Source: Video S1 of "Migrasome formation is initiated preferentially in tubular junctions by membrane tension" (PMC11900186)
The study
The authors ask how mechanical perturbation affects the shape of branched membrane nanotubes, using retraction fibres of live cells, a cell-free model and computation.

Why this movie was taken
It shows the cell-free model. A giant plasma membrane vesicle (GPMV) shed by HEK293T cells is held by micropipette aspiration. Its membrane is labelled with DiI-C12 (red; intensity on a logarithmic scale). Membrane tubes are pulled from it with two optically trapped polystyrene beads, and one tube is moved towards the other to make a three-tube junction. The suction pressure is then reduced to zero and later raised instantly to 0.39 mbar (about 0.074 mN/m membrane tension). Single confocal fluorescence view; the field and axis range change between parts. Axes are in µm; the printed clock runs from 0 to about 647 s. The exact clock times of the pressure changes are not stated for the movie.

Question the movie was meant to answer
Does the shape of the joined membrane tubes change when membrane tension is abruptly altered, and if so where and how quickly?

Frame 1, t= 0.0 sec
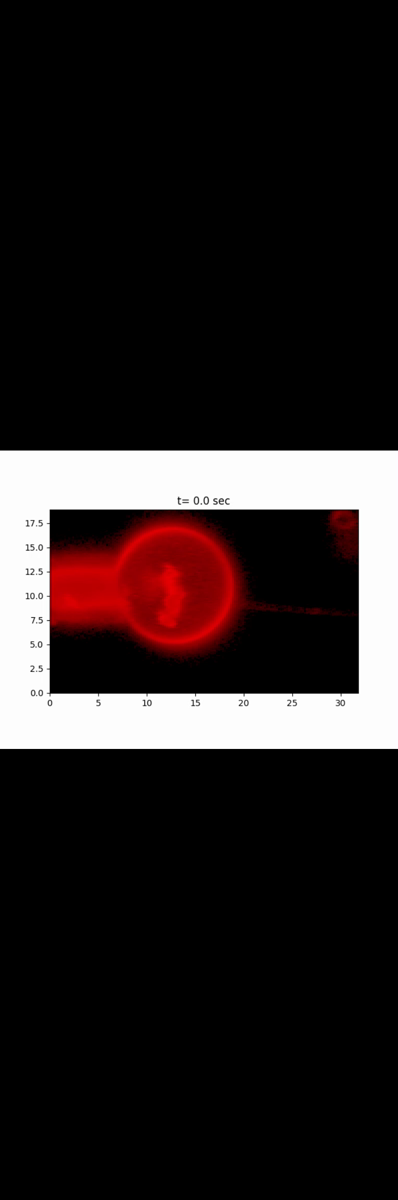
The vesicle is a closed bag of HEK293T plasma membrane, carrying lipids and membrane proteins but lacking a working actin cortex, so its shape is set mainly by membrane tension, bending stiffness and enclosed volume. Pipette suction draws part of it into a tongue and tensions the rest, which works as a membrane reservoir. A bead that sticks to the surface and is pulled away draws out a tube. In standard tube theory, tension tends to narrow the tube while bending stiffness resists, so radius scales as the square root of stiffness over tension, and lower tension should give wider tubes. The experiment asks whether joined tubes follow this rule uniformly or respond specially at their junction.

At the start, DiI-C12 outlines a round, smooth body about 12 µm across, continuous with the tongue in the pipette, which suggests that suction is holding the membrane taut. One straight, faint tube leaves the opposite side and runs out of view, presumably to a trapped bead. It is probably thinner than the optical resolution, so its brightness reports membrane amount better than its apparent width. No junction is visible yet. The ring-like object beyond the vesicle may be the second bead, and the irregular bright material over the vesicle interior is probably trapped or folded membrane.

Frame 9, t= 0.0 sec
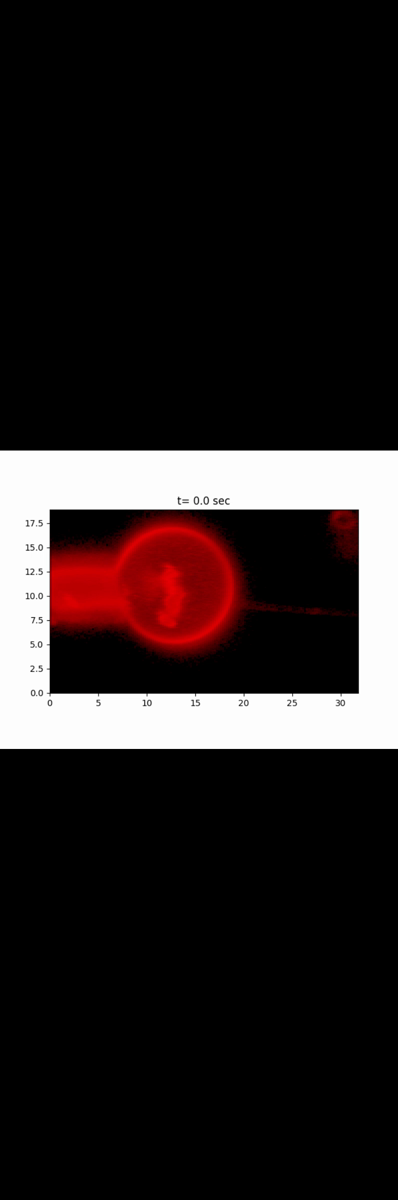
The vesicle, its aspirated tongue and the single tube are unchanged, but the clock has not left 0.0 s, so this is most likely one held image of the starting state. It therefore cannot show whether suction and the tube's pull are in mechanical balance, or whether the tube is stable. The membrane is still a smooth, round reservoir feeding one straight tube, with no second tube or junction in view and no sign yet of a tension change.

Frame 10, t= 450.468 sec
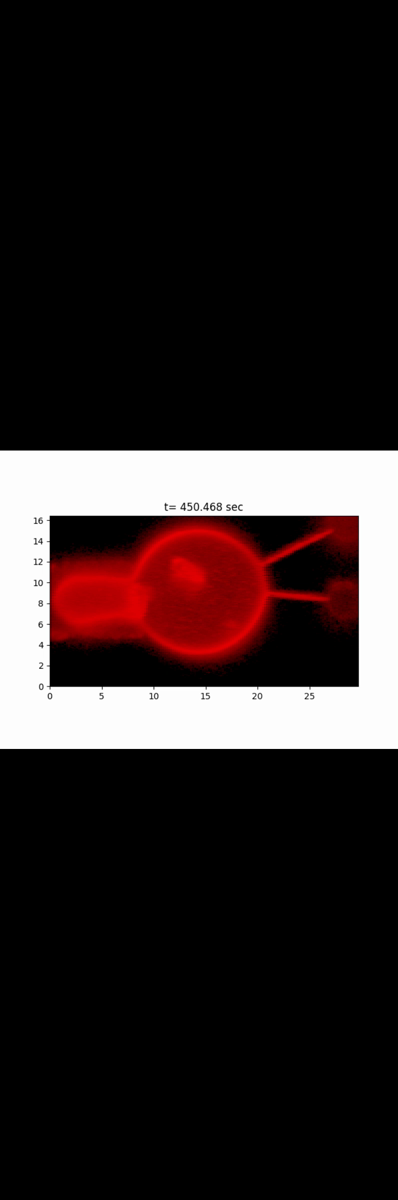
The vesicle now feeds two membrane tubes, each running straight to its own bead, so both are probably held under axial force. They leave the vesicle about 3 µm apart and have not joined. This fits the earlier guess that the ring-like object was the second bead. The first tube, which previously ran at least 12 µm to the field edge, seems to have been replaced by, or shortened to, one of about 6 µm. If shortened, its surplus membrane would have flowed back into the vesicle.

Both tubes carry much more DiI-C12 signal than the first tube did, while the vesicle rim is about as bright as before. The simplest reading is more membrane per unit length, hence wider tubes at lower tension, but a better focal plane could also contribute. The tongue's rounded end is now in view, still about 7 µm inside the pipette, so release of suction cannot be confirmed. The internal membrane material has moved and changed outline, so it is probably not fixed in place.

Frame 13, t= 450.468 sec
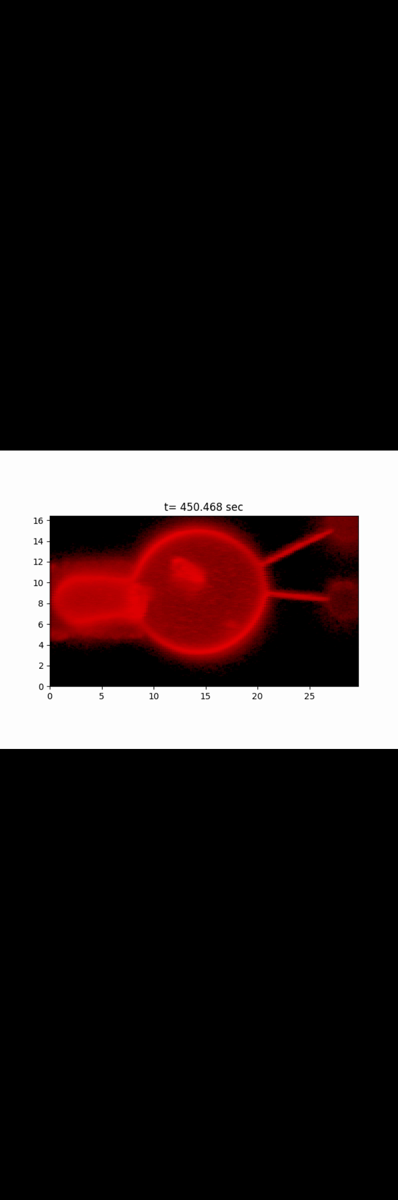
The vesicle and its two separate tubes have not changed, and the clock is still at 450.468 s, so this is again one held image rather than evidence that the membrane is at rest. It fixes the configuration before joining: both tubes run straight from the vesicle to their beads, with no slack or beading, and each is about equally bright along its length. Even labelling along each tube suggests a nearly constant radius, as expected if each tube is in equilibrium with the same membrane reservoir.

The two tubes are also similarly bright, which fits their drawing on one vesicle at one tension. This gives a useful reference, because any later swelling or thinning confined to a junction would stand out against these uniform, unbranched tubes. The frame adds nothing on whether suction has been released.

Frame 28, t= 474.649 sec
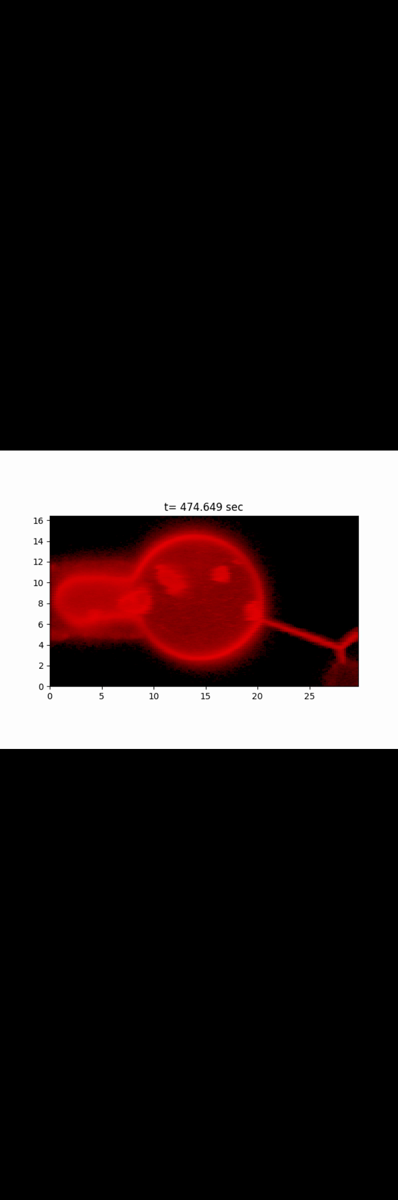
The vesicle's two tubes merge into one branched network, in two visible steps. By 462.0 s a single tube leaves the vesicle, from a point between the two former bases, and runs past the near bead to the field edge; no second attachment remains in view. By 474.6 s the near bead lies well away from its earlier place and a three-way junction is plain, with a stem about 8 µm long, a short branch to that bead and another heading out of view, presumably to the second bead.

In other vesicle systems, adjacent tubes coalesce because one shared tube costs less energy than two, with their bases merging like a zipper. A shared base lying between the old ones fits that, though the contact itself falls between images, so fusion at a contact point remains possible. The stem is no brighter than either earlier tube, which favours one tube over two side by side, although the logarithmic scale weakens that test. After merging, the stem's base moved about 3 µm farther along the vesicle as the bead moved, as expected for a fluid membrane with nothing anchoring it.

The branches meet at roughly 120°, as expected if all three pull with similar force. No swelling stands out at the junction and the tongue's end has not moved, so there is no sign yet of a tension change.

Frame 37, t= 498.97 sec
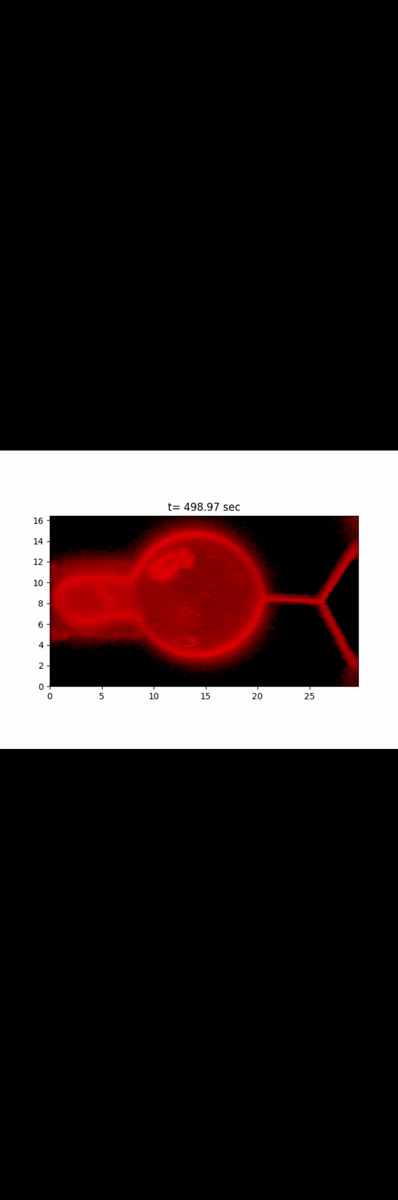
The joined tubes have settled into a nearly symmetric Y, most likely because the beads or the vesicle were repositioned. The stem has shortened from about 8 to 5–6 µm, while the branch to the near bead has grown from under 2 µm to more than 5 µm. Faint bead signal beyond both branch ends supports the earlier guess that each branch leads to its own bead.

The junction has moved relative to the vesicle, yet its three angles remain close to 120°. Keeping these angles while lengths change strengthens the case that the tubes pull with similar force. The junction probably slides through fluid membrane, passing lipid between tubes, to the point that minimises total tube length. The stem's base has also shifted along the vesicle, and the bright material formerly beside it is gone, so that material was not anchoring it.

The stem and one branch are equally bright, as expected of tubes drawn at one tension; the branch probably leading to the near bead is a little dimmer, perhaps because it lies slightly out of focus. The junction is not swollen and the tongue's end is unchanged, so no tension change is evident.

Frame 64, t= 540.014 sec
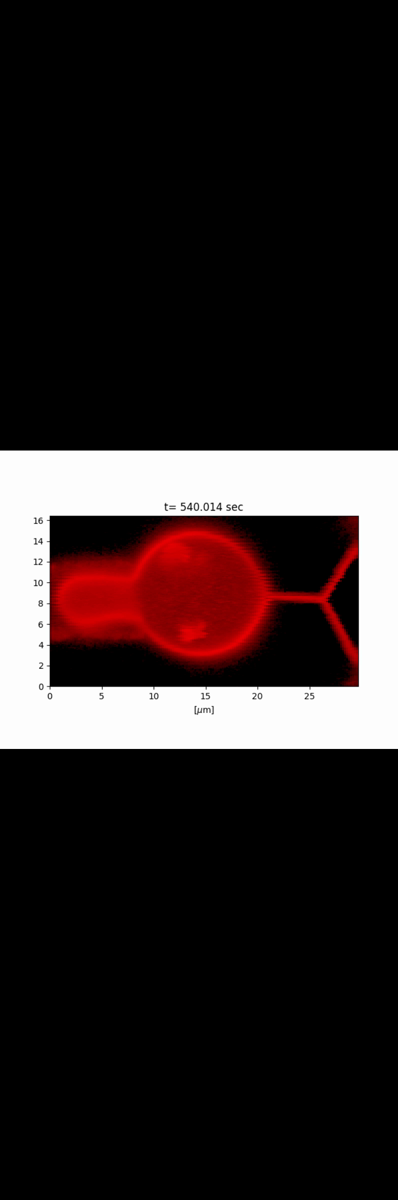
The joined tubes hold a stable geometry, and at the end of the interval the vesicle begins to slacken. For about 41 s the three tubes stay straight, the stem stays 5–6 µm long, and the junction keeps its place and angles near 120°. This supports the view that the junction slid to a position where nearly equal tube forces cancel. Membrane fluidity lets it settle there, while the beads, probably held still, keep the branches from retracting.

By 540.0 s the tongue's tip has withdrawn about 0.3 µm toward the body, after keeping its place to within 0.1 µm since 450 s, and the vesicle's far pole has moved about 0.2 µm the other way. The stem has brightened slightly while the vesicle rim is little changed. Together these suggest that suction has been reduced and that the tubes are widening as tension falls, as standard tube theory expects. Line-to-line scan offset in this image makes the displacements alone weak evidence, but it would not brighten the stem. The junction is not swollen, so lower tension by itself has not produced a bulge.

Inside the vesicle, bright patches shift, fade and reappear while the rim stays round. They are probably membrane fragments or folds drifting through the focal plane, with no evident effect on the tubes.

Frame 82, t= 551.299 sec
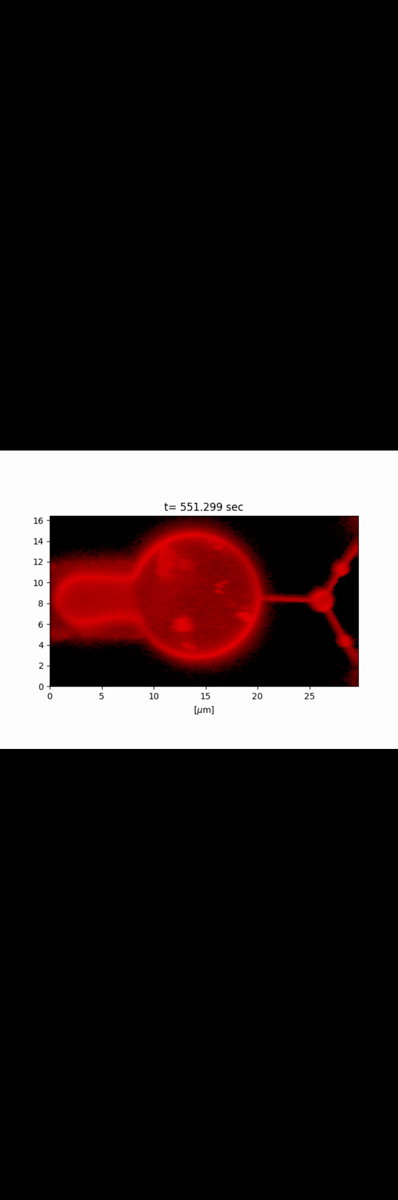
The vesicle lost and then regained tension, and the joined tubes answered the re-tensioning by gathering membrane and fluid into bulges. It first slackened fully: by 545.7 s the tongue had tapered and withdrawn more than 1 µm and the body bulged about 1.5 µm toward the tubes, as expected with suction off. The Y stayed unbeaded and its tubes were brighter than before slackening began, consistent with wider tubes at low tension. By 551.3 s the tongue had refilled and the body was round, so suction was probably restored in between. The junction is now a swelling about 2 µm across, each branch carries a smaller bulge about 3.5 and 4.5 µm away, and the intervening tubes are thinner and dimmer than before.

Higher tension probably squeezed the widened tubes faster than their fluid could drain into the vesicle. That is the explanation given for the bulges that tension jumps raise on single tubes pulled from similar vesicles (PMC9950420). The largest bulge forms at the junction, where computation finds bulging energetically cheaper than along a tube (PMC7617726). The unbeaded stem may have drained into the vesicle or the junction. The whole change took under 6 s.

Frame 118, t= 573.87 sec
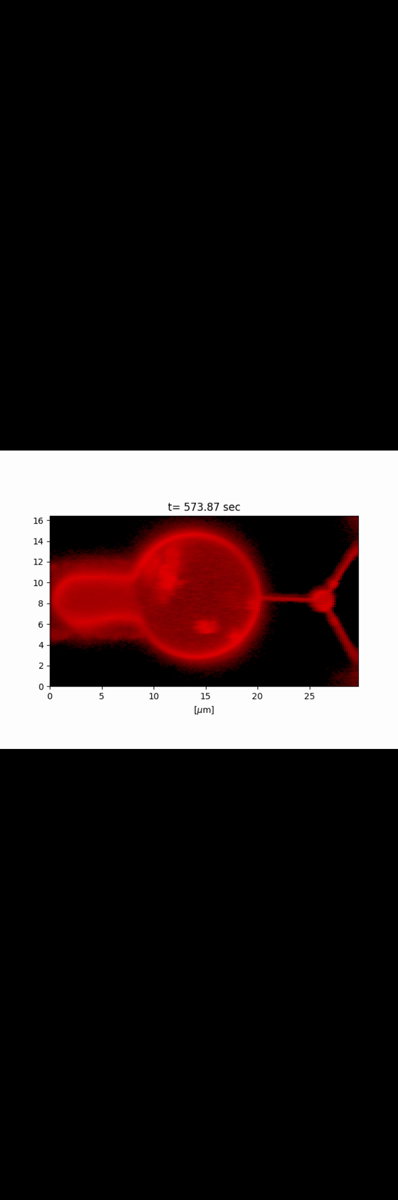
The tension-induced bulges are now moving toward the junction and shrinking, while the swelling at the junction persists. One starts about 3.5 µm from the junction's centre and ends as a slight thickening about 1.8 µm away. The other starts about 4.5 µm away, slides in past 3.2 µm at 568.2 s, and at 573.9 s remains only as a faint thickening about 2 µm away. Both therefore migrate while losing volume, so neither simply drains in place. Bulges on single tubes pulled from similar vesicles can also move along the tube (PMC9950420).

The vesicle stays round, so this is probably relaxation under raised tension. At similar tension a smaller bulge has higher internal pressure and should empty into a larger one, as in coarsening of pearled tubes. Fluid squeezing through narrow necks would explain why clearing takes over 20 s when the bulges formed within 6 s.

The junction remains just over 2 µm across, with no measurable growth, so the extra volume may be too small to see or some fluid may have leaked down the stem. The tongue's tip creeps about 0.3 µm deeper into the pipette over this interval, so the vesicle too is still yielding slowly to the suction.

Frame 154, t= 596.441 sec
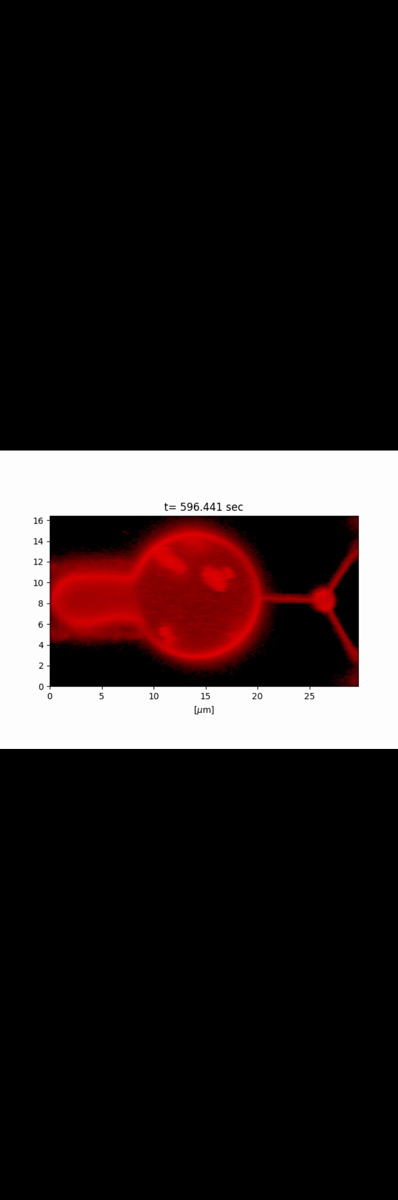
The branched network finishes clearing both branches and now holds its excess in a single swelling at the junction. At 579.5 s the remnant of each branch bulge abuts the swelling, about 1.5 µm from its centre, and by 585.2 s neither stands out, so both most likely merged into the junction. The branch bulges thus lasted about 28–34 s, close to the 29 s average for bulges on single tubes from HEK293T vesicles without added tetraspanin 4 (PMC9950420). The junction shows no growth as they arrive, so little volume was left in them.

The junction's swelling has already lasted 45 s and keeps its width of just over 2 µm. A location effect would fit, since bulging is computed to be cheaper at a three-way junction than along a tube (PMC7617726). Trapped fluid would also fit: the swelling's smaller radius should give it higher pressure than the vesicle, pushing fluid back down the stem, but flow scales with about the fourth power of tube radius. With a stem radius of tens of nanometres, I would estimate several minutes or more to drain.

Stem and branches are dimmer than just after re-tensioning while the vesicle rim is not, so the tubes are probably still narrowing. A longer-lived stable swelling cannot yet be excluded.

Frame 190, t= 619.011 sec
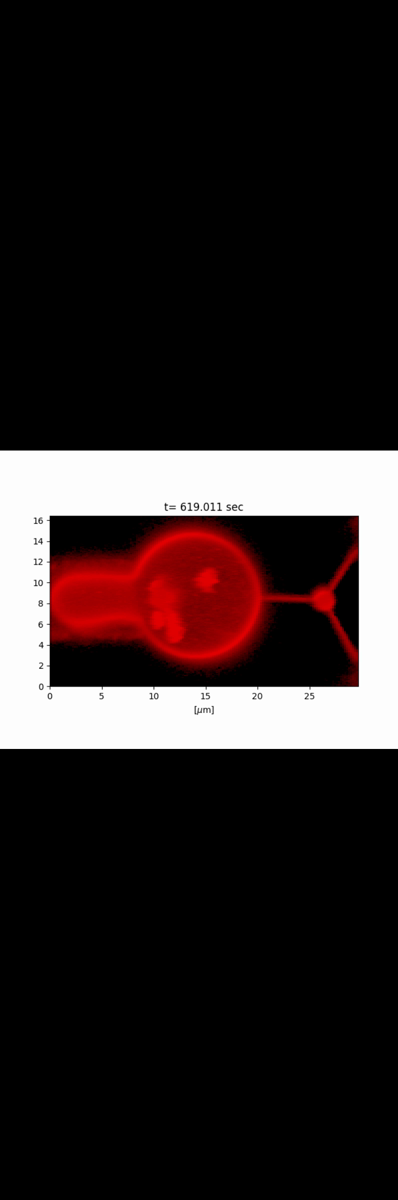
The network keeps its single swelling at the junction, just over 2 µm across, and both branches remain smooth in view. The swelling has now lasted at least 68 s, compared with the under 6 s it took to appear. No new bulges form, so nothing suggests a further jump in tension.

The vesicle body stays round and constant in size, but the tongue's tip has crept farther into the pipette and now almost reaches the field edge. Before the slackening the tip held its place for more than 70 s, so the creep probably belongs to the higher suction: the vesicle is still giving up a little area or volume, and this is a slow relaxation rather than complete rest.

Any change in the junction's width over this interval is within the measurement scatter of a few per cent, so slow drainage down the stem remains possible. The plateau fits both trapped fluid and a longer-lived stable shape. The junction also keeps its position and roughly 120° angles, so the tubes probably still pull equally and the swelling does not upset their balance.

Inside the vesicle, the membrane fragments keep rearranging, with a larger cluster appearing near the tongue's mouth, probably by drifting into focus. The tubes show no response to them.

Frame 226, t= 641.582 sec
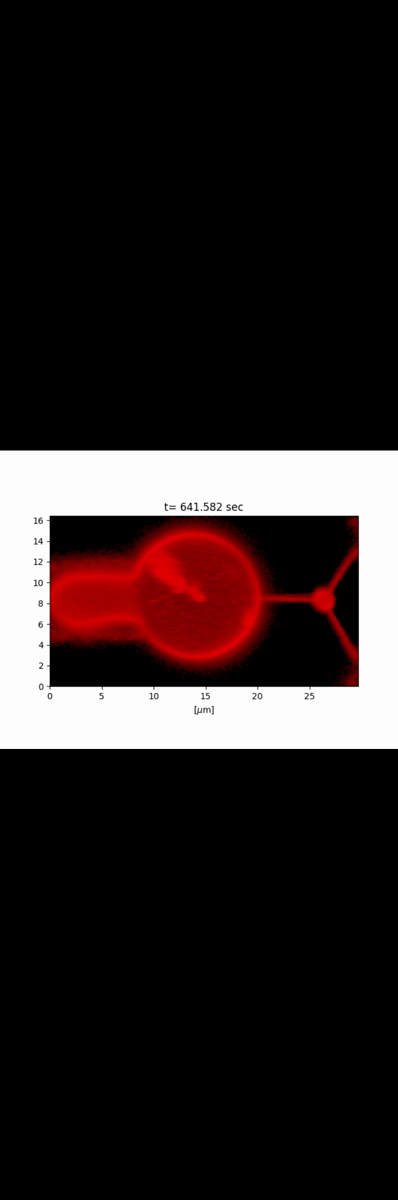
The network stays in the state it reached after re-tensioning, with one swelling at the junction, smooth branches and a straight stem, but the swelling may now be shrinking slightly. Its apparent width is about 4% below the value around 574 s, which would be about 10% of its volume, and the decline continues a slow trend rather than a step. The vesicle rim has not dimmed, so dye loss is unlikely to explain it. At that pace emptying would take roughly ten minutes, which agrees with slow leakage through a narrow stem. The change is close to the limit of what can be measured, and a shape settling toward a smaller stable swelling is not excluded.

The swelling has lasted at least 90 s, against under 6 s to form, and no visible bulge has been feeding the junction for more than 50 s.

Inside the vesicle, fragments shift by micrometres within about 6 s, and some appear in the tongue's mouth, probably drifting in the lumen. Some lie against the rim near the stem's base without visibly deforming rim or stem.

So the abrupt tension rise changed the tubes quickly, and the lasting change is at the junction.

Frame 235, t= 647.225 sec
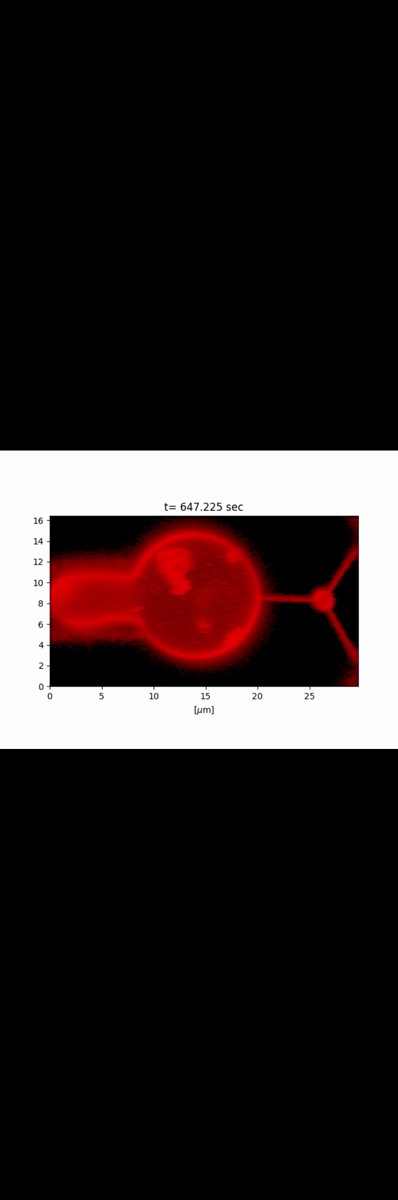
The network ends the movie in the same state, with one swelling at the junction, smooth branches in view and a straight stem. The swelling has now lasted about 96 s, far longer than the bulges on the branches, and has lost at most a few per cent of its apparent width. My 2 µm figure is probably an overestimate, because the logarithmic intensity scale broadens apparent edges. The tubes have dimmed relative to the vesicle rim since re-tensioning, so they have probably narrowed, although the scale does not allow a radius to be read.

Inside the vesicle, the membrane fragments rearrange again. The patch near the stem's base is gone, and one now lies about 2 µm further along the rim, perhaps the same fragment drifting. The stem and junction show no response, so these fragments are unlikely to be holding the swelling in place.

The joined tubes therefore do change shape when tension rises abruptly: bulges appear within 6 s, those on the branches move into the junction and are gone within about 34 s, and the junction's persists. Slowly draining trapped fluid, held where bulging is cheapest, remains my preferred explanation, but the movie ends too soon to exclude a stable swollen junction.

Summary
The vesicle is a fluid membrane reservoir without a working actin cortex, tensioned by pipette suction and feeding tubes held by beads. At 0 s it fed one faint tube; by 450 s it fed two brighter tubes. By 462.0 s they shared one base on the vesicle, and by 474.6 s a three-way junction was in view. From 499 s they formed a Y with angles near 120°, which suggests nearly equal tube forces.

Slackening probably began by 540.0 s, when the tongue's tip had withdrawn slightly and the stem had brightened. By 545.7 s the tongue had retreated and the body bulged toward the tubes, as expected with suction off; the Y stayed unbeaded with brighter, probably wider, tubes. By 551.3 s the tongue had refilled, the junction had swollen to an apparent 2 µm, each branch carried a smaller bulge and the tubes were thinner. Raised tension probably squeezed fluid out of the widened tubes faster than it could drain. Both branch bulges moved to the junction while shrinking, abutted it at 579.5 s and were gone by 585.2 s. The junction's swelling lasted to the end at 647.2 s, shrinking by at most a few per cent in width.

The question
Yes: the joined tubes change shape after abrupt re-tensioning, and the lasting change is at the junction. It is unswollen at 540.0 and 545.7 s but swollen at 551.3 s, so the response took under 6 s. Slackening alone produced no bulge. The branch bulges lasted about 28–34 s, whereas the junction's swelling persisted about 96 s (596.4 and 647.2 s). Work on similar vesicles also reports that swellings favour three-way junctions after a tension jump (PMC7617726).

The movie answers where clearly, and how quickly only as an upper limit. Pressure times are not marked, so tension is inferred from the tongue and body. One network cannot show reproducibility. Tube radii are unresolved, and the movie cannot separate trapped fluid from a stable swollen shape.

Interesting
1. Both branch bulges travelled some 2–3 µm into the junction as they shrank, while no bulge was seen on the stem. Smaller, higher-pressure bulges may empty into the larger one, and the stem may drain into the vesicle. I am confident of the movement, only moderately of the cause. A soluble lumenal dye and faster imaging could track the fluid, with stem length varied.

2. The junction's swelling outlasted the branch bulges, whose lifetime matches the 29 s average on single HEK293T tubes without added tetraspanin 4 (PMC9950420), and did not shift the junction or its roughly 120° angles. It could be slowly draining fluid or a stable shape; its apparent width fell about 4% after 580 s, near the limit of measurement. Longer recording, bead-force measurement and slow versus instant pressure rises would help; trapped fluid predicts less swelling with slow rises.

3. The vesicle did not come fully to rest after re-tensioning: its tongue crept about half a micrometre deeper into the pipette and the tubes dimmed relative to the rim, whereas the tongue had held still before. I am confident of the creep, but whether it reflects lost volume, unfolding membrane or tube membrane returning is open. A wider field with the whole tongue in view and a volume dye could tell.

